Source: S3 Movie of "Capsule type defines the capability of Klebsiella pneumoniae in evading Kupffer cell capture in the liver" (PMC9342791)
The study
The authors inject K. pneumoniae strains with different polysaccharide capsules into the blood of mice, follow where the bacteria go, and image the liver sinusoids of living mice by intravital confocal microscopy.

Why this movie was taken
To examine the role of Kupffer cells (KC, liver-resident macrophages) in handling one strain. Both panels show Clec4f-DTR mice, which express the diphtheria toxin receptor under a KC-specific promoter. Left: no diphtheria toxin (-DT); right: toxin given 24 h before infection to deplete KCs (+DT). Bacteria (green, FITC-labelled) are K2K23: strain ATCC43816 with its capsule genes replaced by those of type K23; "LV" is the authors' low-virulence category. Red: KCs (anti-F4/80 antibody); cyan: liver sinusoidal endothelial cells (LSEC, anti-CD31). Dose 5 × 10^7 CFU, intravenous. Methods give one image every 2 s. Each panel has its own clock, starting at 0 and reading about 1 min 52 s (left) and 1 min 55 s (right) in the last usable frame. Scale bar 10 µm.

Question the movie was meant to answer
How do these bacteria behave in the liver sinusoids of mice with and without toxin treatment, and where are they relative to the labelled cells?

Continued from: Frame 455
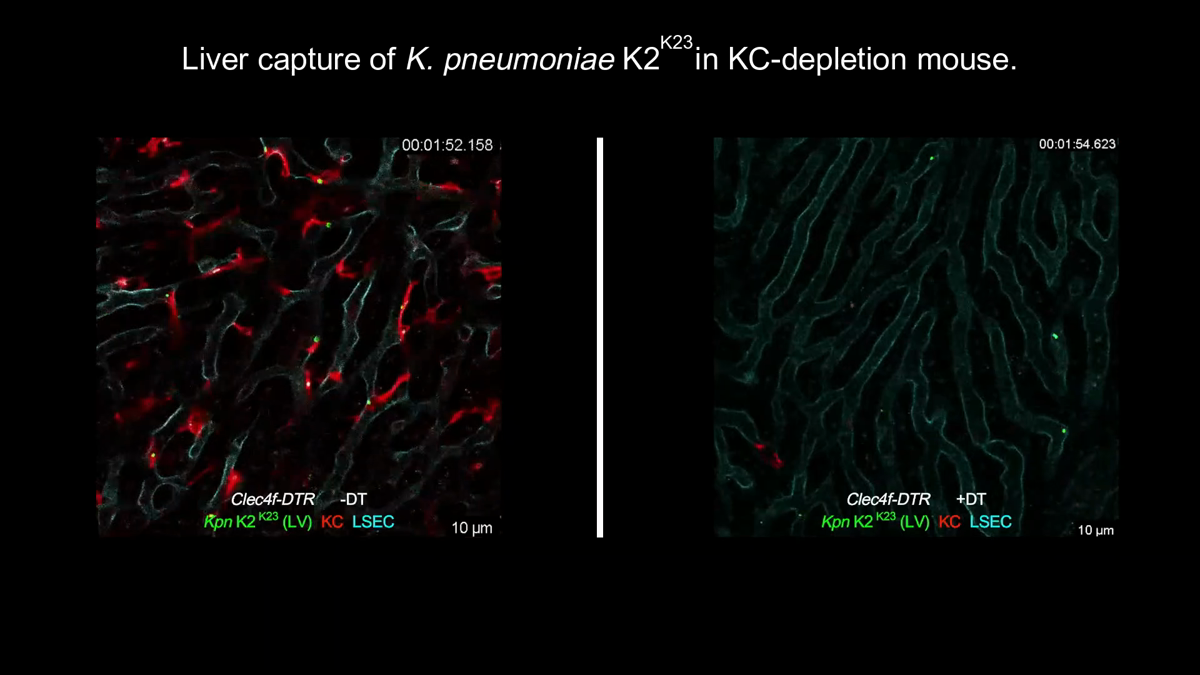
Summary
Kupffer cells sit inside the sinusoids, where blood passes over them, and in the untreated liver they stopped K2K23 bacteria and held them. At clock 0 their F4/80-positive bodies carried only pale, ambiguous inclusions. Two FITC-labelled bacteria came to rest against upper Kupffer cells at about 10 and 13 s and were still there at 112 s. More followed at about 15, 23, 35, 44, 85 and 98 s, several at cell tips, leaving eight clear associated spots in the last image and about ten counting two seen seconds earlier that moved out of focus. At least two catches began as slow creeping along a sinusoid that ended at a Kupffer cell. Other bacteria slid past occupied cells without stopping.

With toxin, Kupffer cells were nearly absent but the endothelial network stayed open. About five bacteria were in view at any moment, and nearly all changed place between images. One stayed in an upper sinusoid from 0 to about 22 s and then vanished; no other was held for more than several seconds, and none built up on the endothelium by 115 s. Recognition of the K23 surface by Kupffer cell receptors, directly or through bound host proteins, probably explains the difference, but no receptor is shown.

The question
In the untreated liver, many bacteria become stationary on or beside Kupffer cells, while some pass through. In the toxin-treated liver, bacteria travel within sinusoids and, with one temporary exception, are not held by endothelium. The movie answers this clearly for behaviour and position in these fields: compare 0 s with 39, 78 and 112 s for retention, follow 15 to 23 s and 76 to 86 s for capture, and compare consecutive images in the treated liver for transit.

It answers only partly why. There is one field per condition, no toxin-treated mouse lacking the toxin receptor, and no measure of flow. Binding cannot be separated from uptake, contact in depth is uncertain, and killing or total liver clearance is not measured. The companion S1 movie helps with the capsule: the K23 strain and a capsule-free mutant both gather at many lasting sites, whereas the K2 strain has few. K23 might therefore be recognised itself or might simply fail to hide the surface beneath. In other work, low-virulence capsule types are caught by Kupffer cells, and C-reactive protein links at least 20 capsule types of various pathogens to them (PMC12705745); neither is tested here for K23.

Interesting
1. Capture can follow slow travel. One bacterium crept toward a Kupffer cell tip and stopped at 23 s; another crept along a side sinusoid and stopped on a cell's shaft at about 85 s, where F4/80 faded as that part of the cell left focus. Yet others crept past occupied cells, and slow bacteria also occur without Kupffer cells. Weak contact may give receptors time to bind, or low local flow may cause both. Moderate confidence in the sequence, low in the cause. Test with inert beads and a plasma flow tracer, counting captures per encounter against approach speed.

2. Moving bacteria were about four times as frequent per image after toxin (roughly five against one). Kupffer cells may be emptying the blood, but different times after injection, perfusion or focal depth could do the same. High confidence in the difference, low in the cause. Test by imaging from before injection, with timed blood counts and several fields per mouse.

3. One bacterium was held for about 22 s in the Kupffer-depleted liver and then vanished. In the companion S2 movie, a few capsule-free bacteria also lodge in depleted sinusoids, so another, weaker holding mechanism may exist, perhaps endothelial contact, a stalled vessel or a few remaining macrophages. Moderate confidence in the hold, low in its mechanism. Test with three-dimensional imaging, flow tracers and counts of held bacteria for each capsule type, with toxin-treated wild-type controls.

